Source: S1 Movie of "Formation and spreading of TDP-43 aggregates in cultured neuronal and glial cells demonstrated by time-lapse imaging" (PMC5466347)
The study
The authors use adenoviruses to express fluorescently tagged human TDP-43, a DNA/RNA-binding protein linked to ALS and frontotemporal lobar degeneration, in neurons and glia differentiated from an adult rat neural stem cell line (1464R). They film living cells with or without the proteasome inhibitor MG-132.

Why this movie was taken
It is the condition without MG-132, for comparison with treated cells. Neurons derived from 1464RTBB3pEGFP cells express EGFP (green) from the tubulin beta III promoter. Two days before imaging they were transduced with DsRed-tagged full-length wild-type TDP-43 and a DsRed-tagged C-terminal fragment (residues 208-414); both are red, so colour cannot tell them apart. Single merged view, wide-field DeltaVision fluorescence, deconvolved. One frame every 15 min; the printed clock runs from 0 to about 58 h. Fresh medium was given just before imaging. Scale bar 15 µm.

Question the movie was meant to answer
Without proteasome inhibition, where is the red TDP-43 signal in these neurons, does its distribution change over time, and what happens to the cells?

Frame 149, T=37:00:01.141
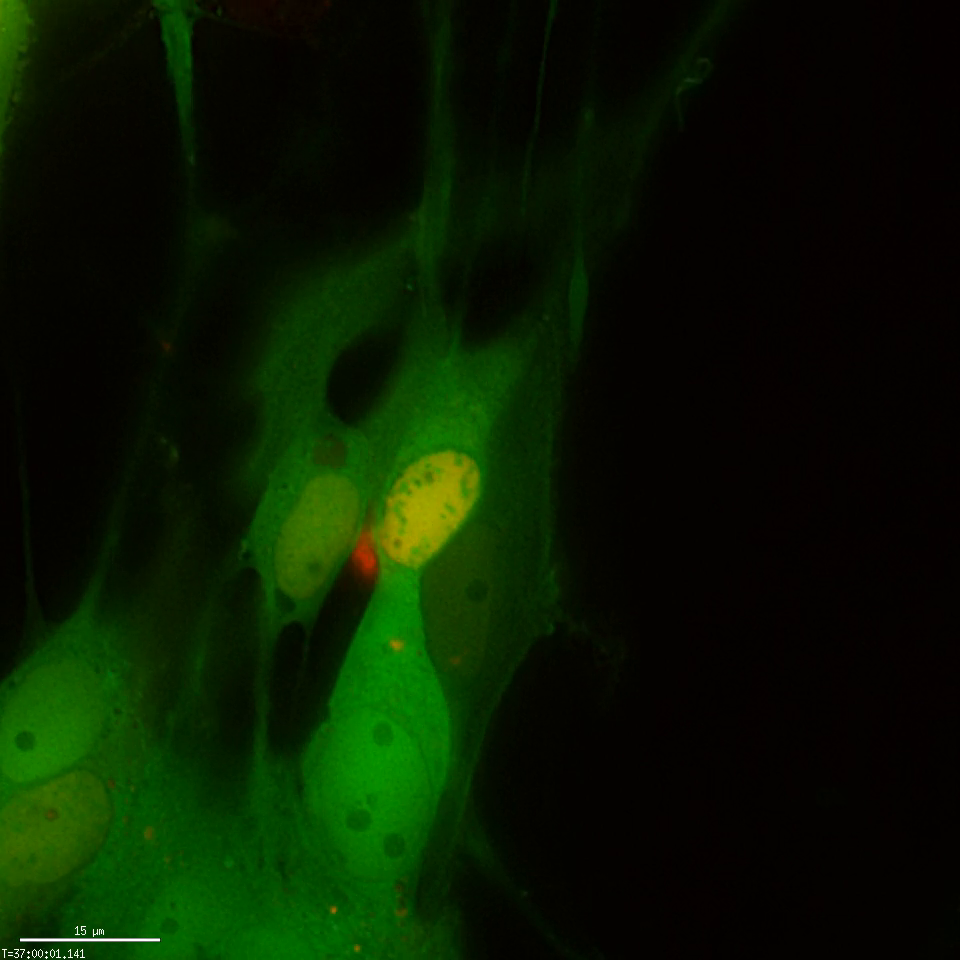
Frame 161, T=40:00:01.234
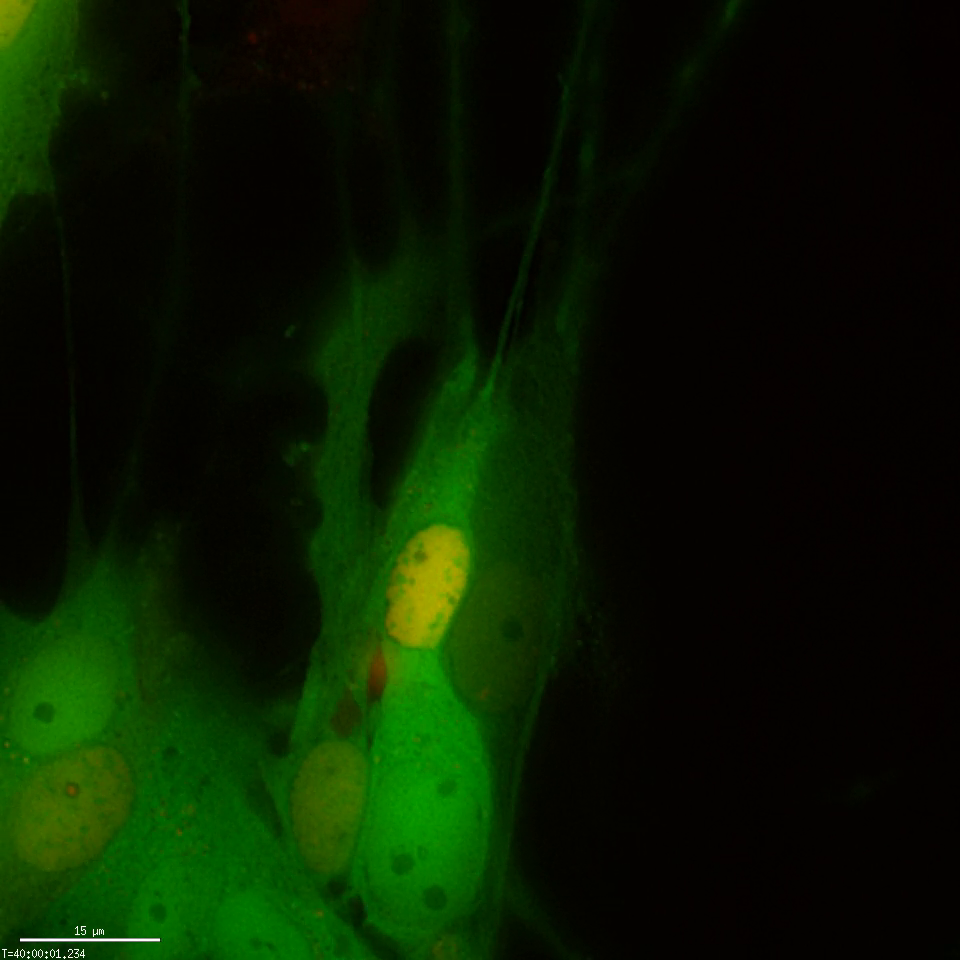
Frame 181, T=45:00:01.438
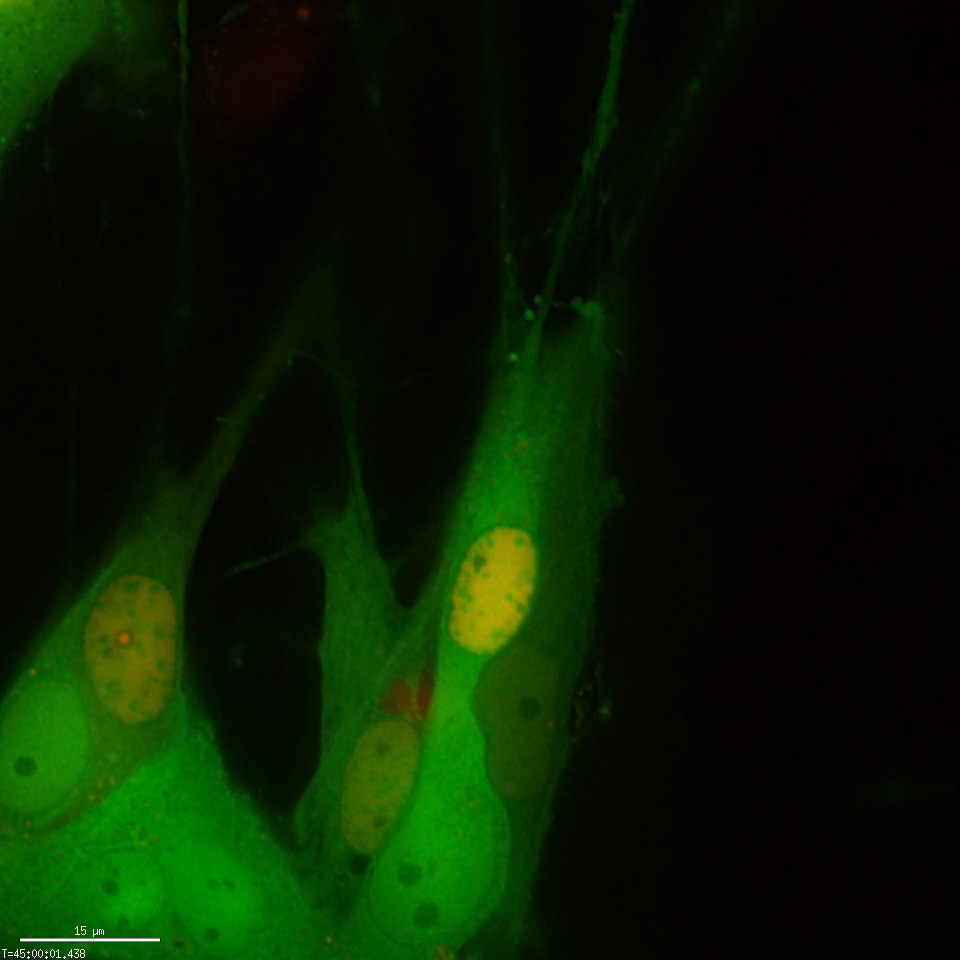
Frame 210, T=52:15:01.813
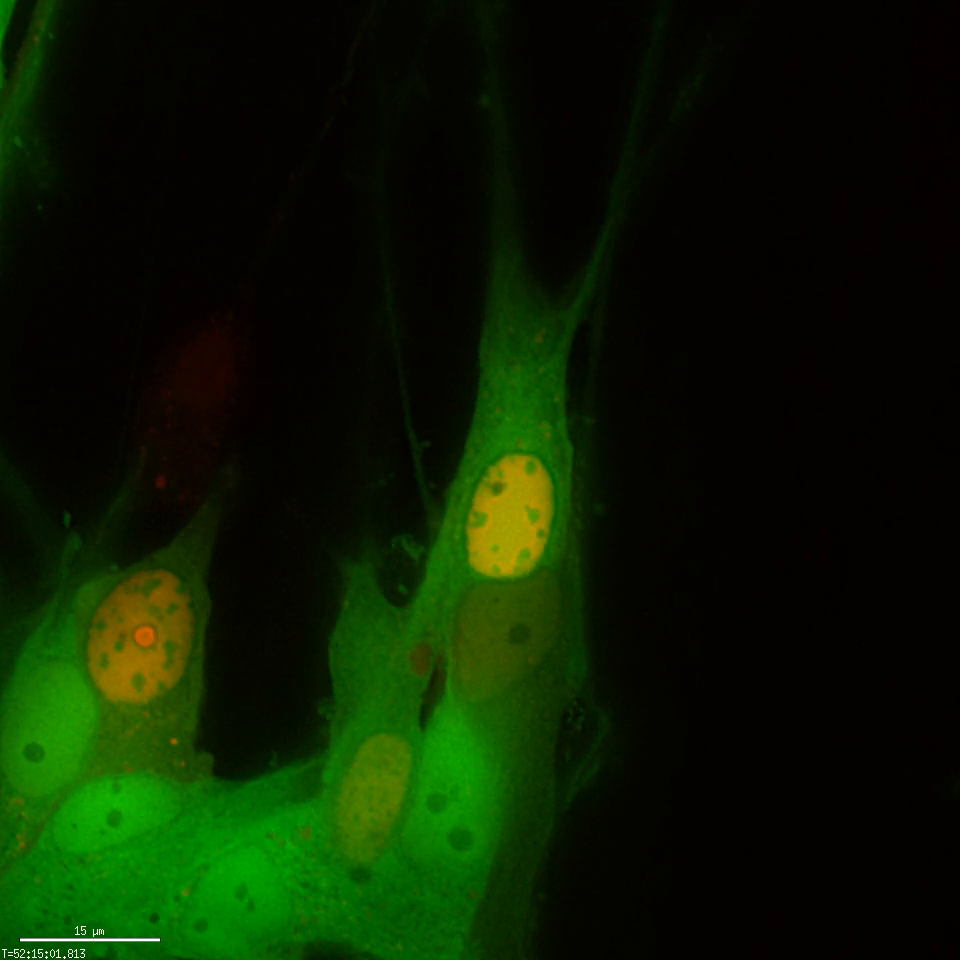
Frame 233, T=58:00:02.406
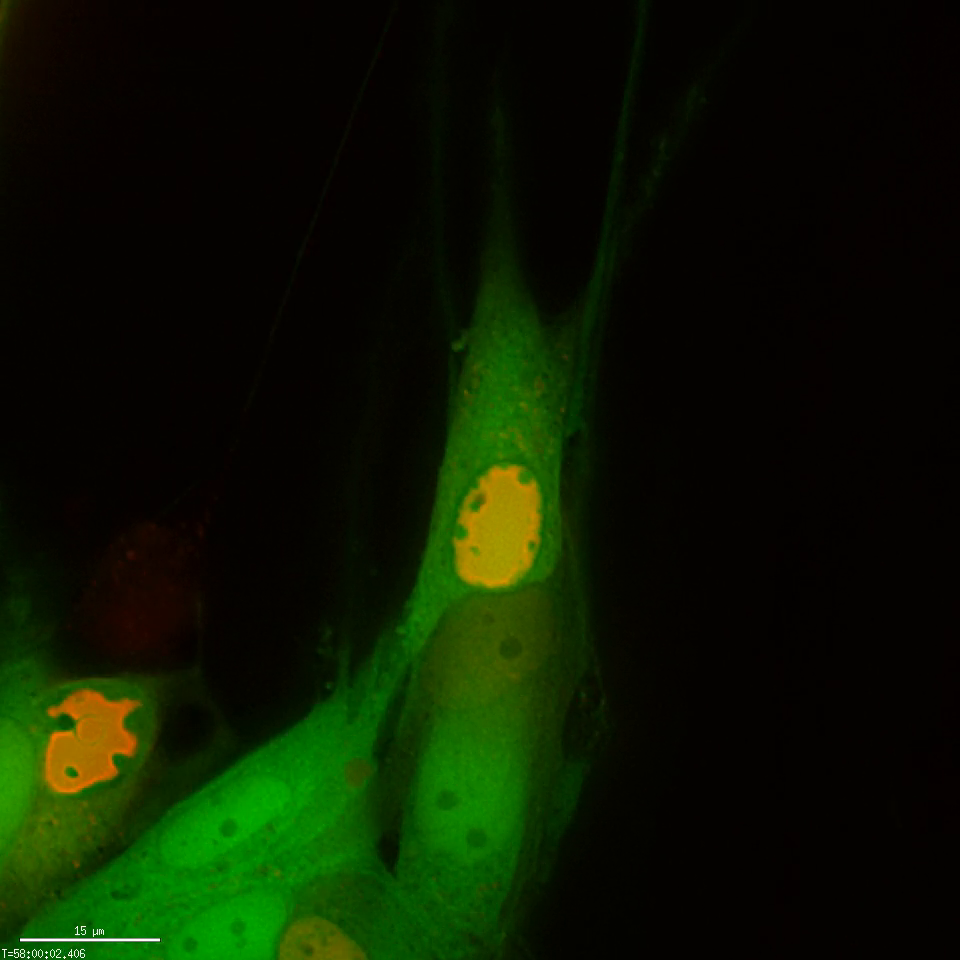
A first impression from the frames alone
A single intranuclear DsRed focus, ringed by a DsRed-poor zone, grows for over 15 hours and travels with a migrating nucleus. Frames: one focus persists, widens from about 0.9 µm at 45 h to about 2.5 µm near 57 h, and keeps a dark ring while the surrounding nucleoplasm fills with DsRed. The central nucleus, at similar or higher DsRed, forms no such focus, so load alone does not explain it. Inference: it may have nucleated inside a nucleolus or a nuclear body, the ring being the remaining host structure, or it may be an aggregate depleting its surroundings. A body within a TDP-43-poor shell is also reminiscent of layered nuclear TDP-43 bodies known from RNA-binding-deficient TDP-43, though that geometry differs and is not established here.

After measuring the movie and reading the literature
One red TDP-43 ball grows inside a nucleus
In one untreated neuron (1 of 5 red nuclei that could be measured), a single round spot of red-tagged TDP-43 appeared inside the nucleus where a small green-poor spot was already visible, and grew over about 18 hours to at least 2 µm, while a neighbouring nucleus with three times more red at that time had none in the plane filmed.

This is one focus in one cell: 1 of 5 measurable red nuclei in the movie, and none in sampled frames of five other movies, all MG-132-treated. No z-stack, marker, bleaching or two-colour test is available, so mechanism is untested.

The focus itself is real. A single round DsRed body sits in the nucleus of a lower-group neuron, follows it through large displacements, and is still outlined when the nucleus collapses in the last frame. It is first clear at 34.5 h, five hours before the reader's window, at about 0.6 µm, near the resolution limit. It widens to about 2 µm by 52 h, close to 0.1 µm per hour. After that the automatic width fails; about 2.5 µm is an estimate by eye.

The green channel adds something. EGFP shows a compact poor spot from 33.5 h. At 33.75-34.25 h red there is no brighter than nucleoplasm, and red then appears at that spot. As the red ball grows, a dark green ring widens with it, from 0.54 to 1.18 µm radius. Red-poor holes in the same nucleus have deeper red dips but almost no green dip, so the ring is not simple leakage of a red dip. This favours a rim that excludes soluble protein over mere TDP-43 depletion.

Several measurements pull the other way. Red at the spot is inconsistent in early frames (1.03 at frame 141, 0.83 at 152), and at frame 150 the nucleus does not stand out by the focus filter. The green core soon reaches nucleoplasm level, which could be bleed-through. The images are deconvolved, compressed and single-plane, and a faint red dot could have been lost before 34.5 h. 'Spot first, red second' is suggestive, not proven.

Load alone does not account for it. At onset this nucleus read 37 and the central one 113, without a comparable focus. Once the central nucleus nears saturation, after about 47 h, clipping could hide one, so the comparison holds only before then. Saturated nuclei flatten at 160-170 with bright edges; the focus's late dimming and pale centre are therefore not biology.

The best reading is a spherical nuclear TDP-43 condensate or inclusion, perhaps formed in or on a small nuclear body. A nucleolus-like neighbour stays empty. It lacks the anisosome geometry, in which TDP-43 forms the shell.

The authors describe these cells as diffuse; Fig 4B holds the nucleus without marking the focus. Nuclear TDP-43 puncta of this size are known. What remains new is the day-long growth at a previously EGFP-poor spot with an expanding rim, in one cell.

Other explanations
(1) Real focus, but the rim is mainly deconvolution undershoot, codec loss and bleed-through (25%). For: deconvolved and compressed movie, rim near the resolution limit, rim fades with contrast, codec block outline at frame 138; the green core may be DsRed bleed-through in a solid EGFP-excluding disc; compression could have hidden faint red at 136-138. Against: the green hole is seen before clear red; the hole control gives little red-to-green leakage (it tests red dips, not bright spots, so bright-spot bleed-through stays open).
(2) De novo condensate without a host, itself excluding EGFP from the start, the faint early red being missed (about 12%). For: EGFP spot and red differ by only about an hour, within codec and focus uncertainty. Against: nuclei with more red show none.
(3) Debris or envelope fold above or below the nucleus (<5%). Against: sharp, round, central, keeps its place for 18 h. No z-stack excludes it.
(4) Apparent growth from saturation or focus drift (<5% up to 52 h). Against: red began far below the plateau and the EGFP ring widens in parallel. After 52 h it cannot be separated.
(5) Anisosome (TDP-43 shell, HSP70 core) (<5%). Against: TDP-43 is in the core here; the late bright rim is the clipping signature.

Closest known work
Nearest opened: PMC10023653 (passages): live HEK293T imaging; homogeneous rounded nuclear puncta of 0.5-2.5 µm, increasing over time, occasionally in the nucleus for overexpressed WT TDP-43; anisosomes with a TDP-43-void core are a separate class. Same: round nuclear TDP-43 body of this size, from wild-type protein. Left as new: in a neuron without added stress, one body growing for ~18 h at a previously EGFP-poor spot, with an expanding EGFP-poor rim; n = 1. Abstracts only, not opened: PMC11109982 (live nuclear condensation of human TDP-43 in spinal motor neurons; could be closer), PMC11257039, PMC3287604 (intranuclear aggregates in M337V mice), PMC12688062, PMC13740324.

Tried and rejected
A nearest-peak tracker lost the nucleus in stage jumps, replaced by nuclear segmentation. First radial-profile scripts failed or gave empty bins; main numbers come from overlapping bins. Late dimming and 'hollow' core considered as biology and rejected as clipping. A contrast of 1.05 in an edge nucleus at frame 30 coincides with the scale bar and was set aside. The bright spot in the S6 nucleus after loss of red lies under overlaid transmitted light and cannot be read as DsRed. Nuclear texture in an S2 cell is irregular patches, not a ringed focus.

